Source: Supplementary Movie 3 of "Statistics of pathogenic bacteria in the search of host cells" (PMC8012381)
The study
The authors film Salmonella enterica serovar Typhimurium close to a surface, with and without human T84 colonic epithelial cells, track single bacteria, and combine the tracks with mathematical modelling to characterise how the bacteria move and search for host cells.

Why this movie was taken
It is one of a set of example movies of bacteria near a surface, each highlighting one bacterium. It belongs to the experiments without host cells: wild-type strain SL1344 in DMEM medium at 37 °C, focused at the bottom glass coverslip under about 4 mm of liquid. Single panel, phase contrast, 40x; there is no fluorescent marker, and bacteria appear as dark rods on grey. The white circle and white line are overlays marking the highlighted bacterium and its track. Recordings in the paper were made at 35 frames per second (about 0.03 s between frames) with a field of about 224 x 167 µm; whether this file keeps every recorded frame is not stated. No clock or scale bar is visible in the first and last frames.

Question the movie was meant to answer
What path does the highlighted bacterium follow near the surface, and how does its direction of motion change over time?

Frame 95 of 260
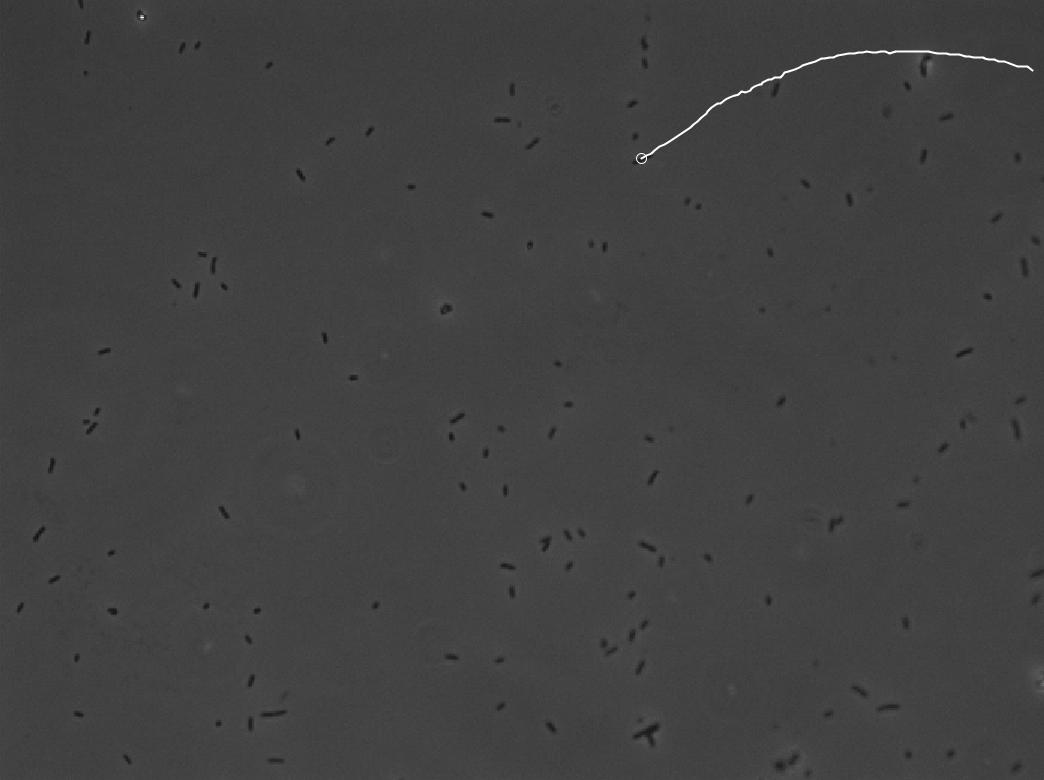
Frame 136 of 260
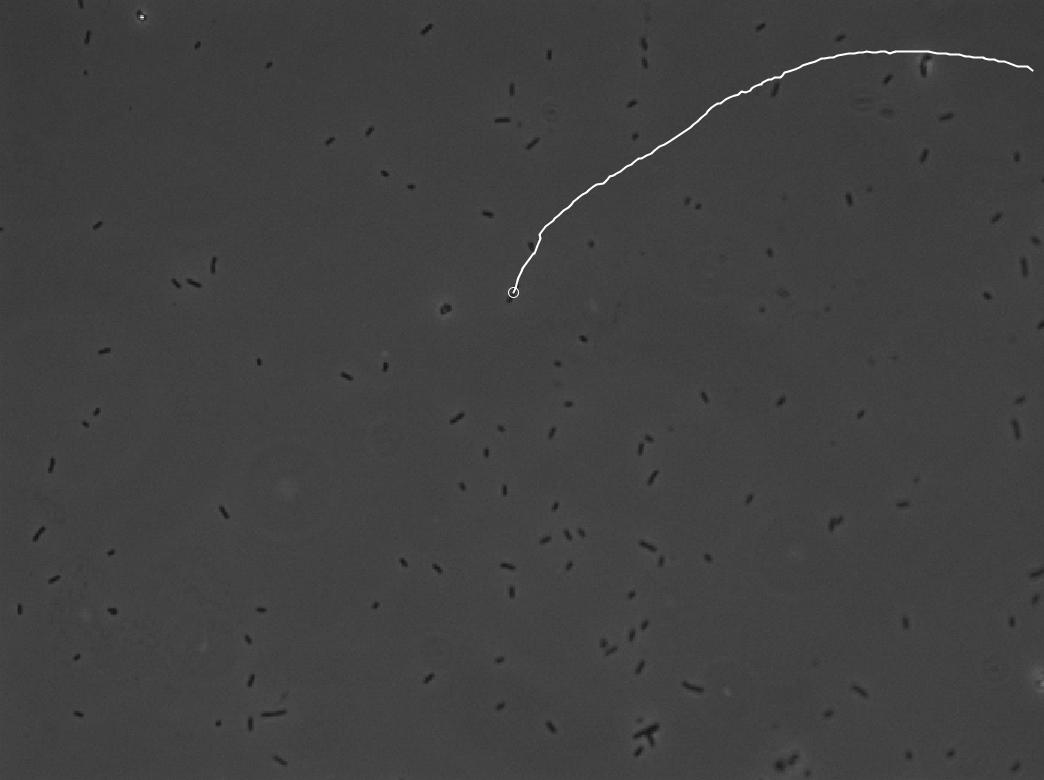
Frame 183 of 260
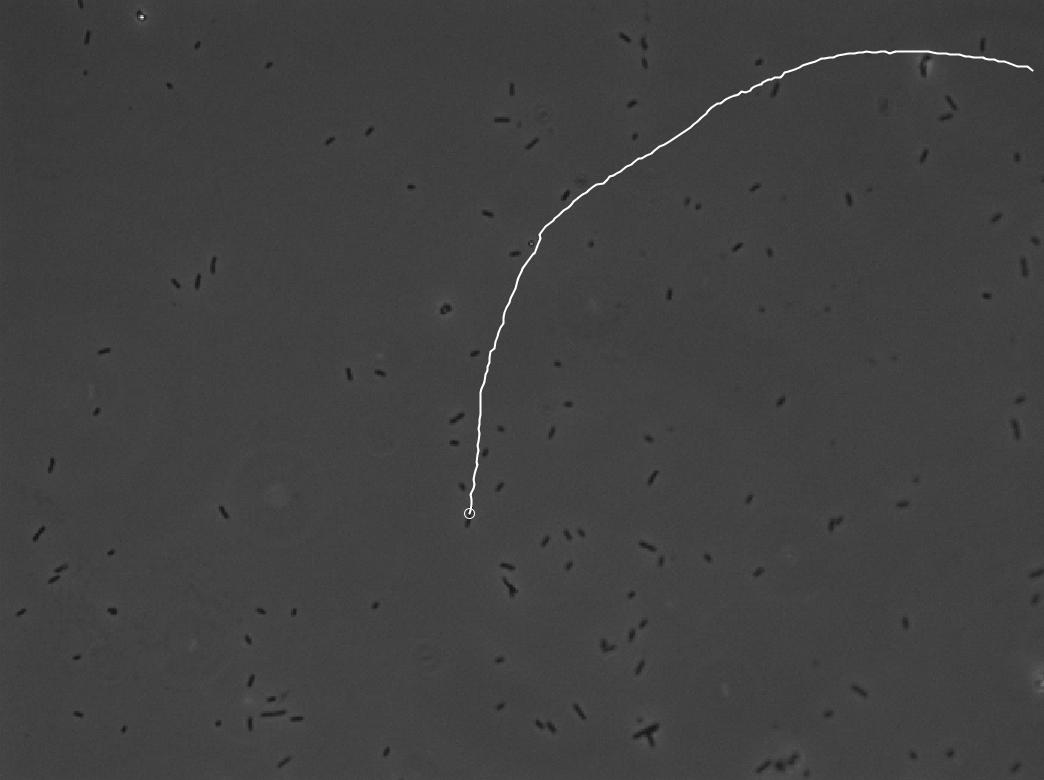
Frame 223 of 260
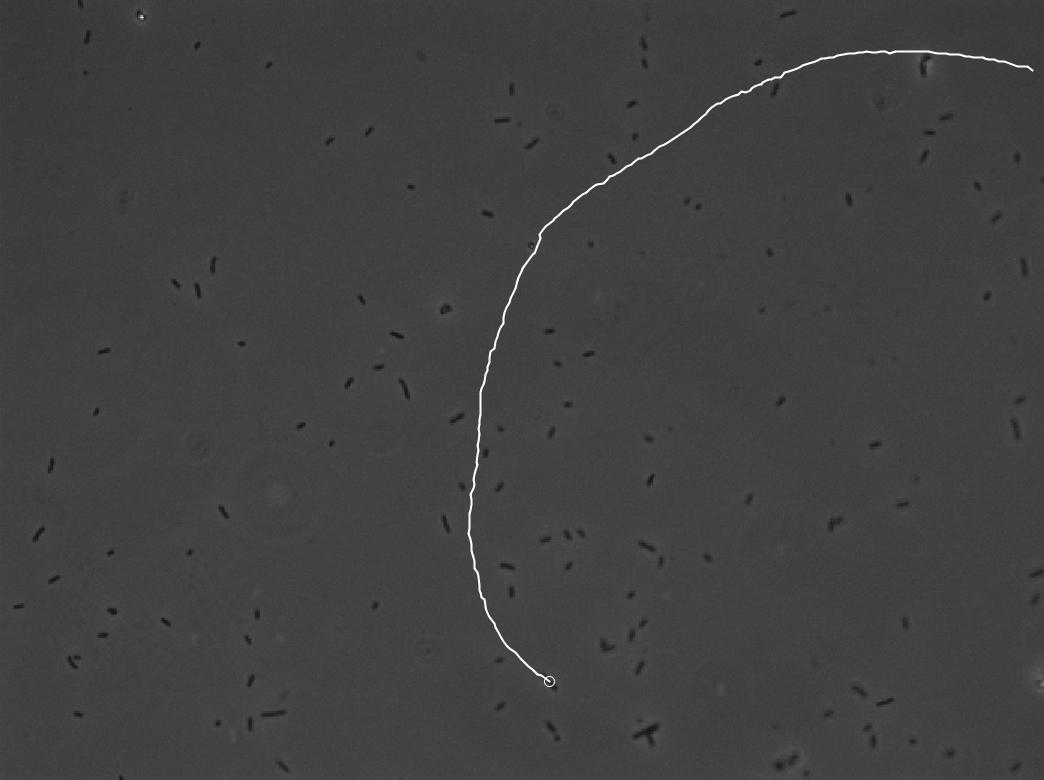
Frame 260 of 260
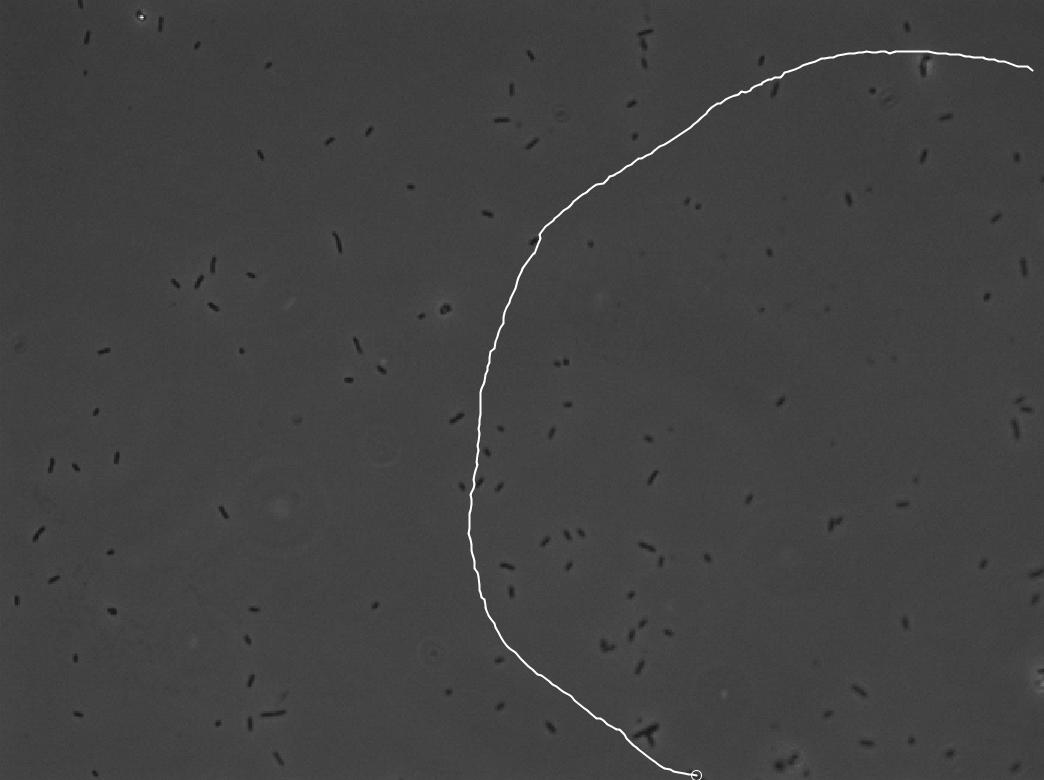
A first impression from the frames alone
A swimmer appears to stop beside a stationary cell and stay for the last 30 frames. One swimmer can be linked from frame 208 to 223 at about 1.1 µm per frame on a tightening right-hand curve. By frame 230 a rod lies about 3 µm from a stationary cell. It remains within about 1 µm of that place in frames 237, 245, 252 and 260, looking shorter at the end. A second swimmer crosses within a few micrometres at about the same time and continues almost straight. This would be a live arrest next to another bacterium, which the notes do not report. Capture by a fimbria or flagellum, snagging on the neighbour, or a motor pause could all produce it; the shortening may mean it tips onto a pole.

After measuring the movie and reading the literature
Swimming Salmonella briefly stops beside a resting neighbour
One Salmonella swimming over glass at about 42 µm per second stopped within one or two frames about 3 µm from a resting cell, was held rigid for about 0.8 s and then swung against it as the movie ended; other cells in these movies stop briefly too, mostly away from neighbours.

The decisive tests of cause could not be run: the movie ends at frame 260, no appendages are visible, and there are no fimbrial or flagellar mutants of this scene. What follows is a confirmed observation with an inferred mechanism.

One swimming Salmonella stops beside a resting cell. Tracked in every frame, it rounds a tightening clockwise arc at about 42 µm/s and halts at frames 229-230, 3.1 µm centre to centre from a small cell that was there throughout. For 27 frames, about 0.8 s, its position varies by about 0.05 µm and its axis by 3.5 degrees, close to a stuck cell. A free tumbling cell should wander more (inference), so it is anchored. It does not stay to the end: from 257 it turns, and by 260 it lies almost against the neighbour. The second swimmer passes without stopping.

Is the neighbour responsible? Probably not. Ten other arrivals or slow-downs in this movie and Movie 2 were not within 3 µm of a resting cell, and five near-surface ones moved on. Of about 60 passes within 3 µm in this movie, 2 were held; in Movie 2, 0 of about 59, including one past this same cell.

Some measurements go the other way. Two of 12 arrivals lie near a neighbour, where only about 4% of swimming time is spent (p 0.06-0.11; about 0.03-0.05 on the eight automatic arrivals that survived checking). The second, at 146-160, is also held rigid, swings against its neighbour and leaves. The other ten turned by 20-59 degrees SD over their whole stay. But isolated cells are sometimes nearly still for short windows, overlapping the second event, and all this was noticed afterwards on two events. Movie 1 has two stops about 5 µm from neighbours without a matched isolated control.

Checking overturned part of my own list: four automatic arrivals were swimmers crossing resting cells.

The source paper does not report the event in the parts read. Figs 1 and 3 and Supplementary Figs 1-3 show moving cells; transient adhesion is mentioned only generally. The nearest paper opened, PMC3406100, describes transient stops of near-surface Salmonella, often at obstacles and without need of type 1 fimbriae, on host-cell layers. What is left as new is small: one or two sub-second holds beside a single resting bacterium on glass.

Ordinary reversible attachment is about 75% likely; snagging on the neighbour about 20%.

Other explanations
1. Snagging or bridging to the neighbour (flagella, fimbriae, body contact): about 20%. For: excess near neighbours, p 0.06-0.11 for 2 of 12; about 0.03-0.05 for the 8 valid automatic arrivals (hand calculation from the same fractions). Both are held rigid, then swing onto the neighbour (257-260; 161-163), and the second leaves by 164-168. Against: n=2, post hoc, p depends on which arrivals are counted; 117 of about 119 passes not held. Rigidity is not clean: in 12-frame windows isolated cells are also nearly still at times (758,61 median SD 4.6, minimum 2.2 degrees; 328,332 minimum 2.0), overlapping the second event (4.3 over 11 frames) though not the target (1.3). No appendages visible.
2. Tumble or motor pause without attachment: about 2%. A free cell should diffuse several tenths of a micrometre in 0.77 s (inference); measured SD is about 0.05 µm.
3. Entanglement with the passing swimmer: about 3%. It crossed the spot 2-3 frames earlier, but left while the cell stayed fixed.
4. Settling cell or linkage error: excluded here frame by frame. Both occur elsewhere: 242,350 comes into focus from above, and four of my automatic arrivals were linkage errors.
5. Tipping onto a pole: the shortening is in one frame, together with a turn and a 1.1 µm step; not decidable.

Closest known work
Nearest: PMC3406100 (opened by passages), Misselwitz et al. 2012. S. Typhimurium SL1344 derivatives swim near surfaces and make transient stops, often at obstacles, then continue or leave; stops did not need type 1 fimbriae or TTSS-1. Same: species, background, near-surface swimming, transient stops, obstacle idea. Differs: the stops quantified in the passages read are on HeLa layers, with host cells as obstacles. Left as new: one (perhaps two) sub-second holds on glass beside a single resting bacterium, resolved at 35 fps.
PMC7042694 (opened by passages): P. aeruginosa reversible attachment; PAO1 can promote attachment of spatial neighbours. Differs: species, exopolysaccharide, much longer timescale.
PMC5155295 (opened by passages): P. aeruginosa pauses while swimming near glass and cells. Differs: species, pili, no link to resting neighbours.
PMC5491521, PMC6855561 (not opened; abstracts): reversible tethers and flagellar attachment with detachment. The source's ref. 26 on transient adhesion was searched for and not found.

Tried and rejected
Frame duplication (none). Linkage error or settling cell for the target (rejected). Movie 2 as continuation: same field by cell pattern, no matching frames (best correlation 0.09).
Corrections to my first report: four of the 12 automatic arrivals in a check (550,727; 380,368; 836,523; 830,714) are swimmers passing over a resting cell with the track jumping to it; their low orientation spread is that of resting cells, so it is dropped. Eight remain, two of them slow or defocused (911,753; 873,744). Four the arrival list missed (437,68; 758,61; 352,378; 242,350) bring the total to 12; the last three descend from above, and 437,68 starts out of focus. I had also left out 352,378 from the pivoting cells and called 758,61 a similar arrival on open glass; it is a landing.
Pass counts may include broken tracks. Movie 1 (every second frame; detector gave 86 hits, many repeats) shows two stops about 5 µm from a neighbour with orientation SD 8.7 and about 4.9-8.0 degrees; no isolated Movie 1 arrest was measured, so it neither supports nor refutes a neighbour effect.

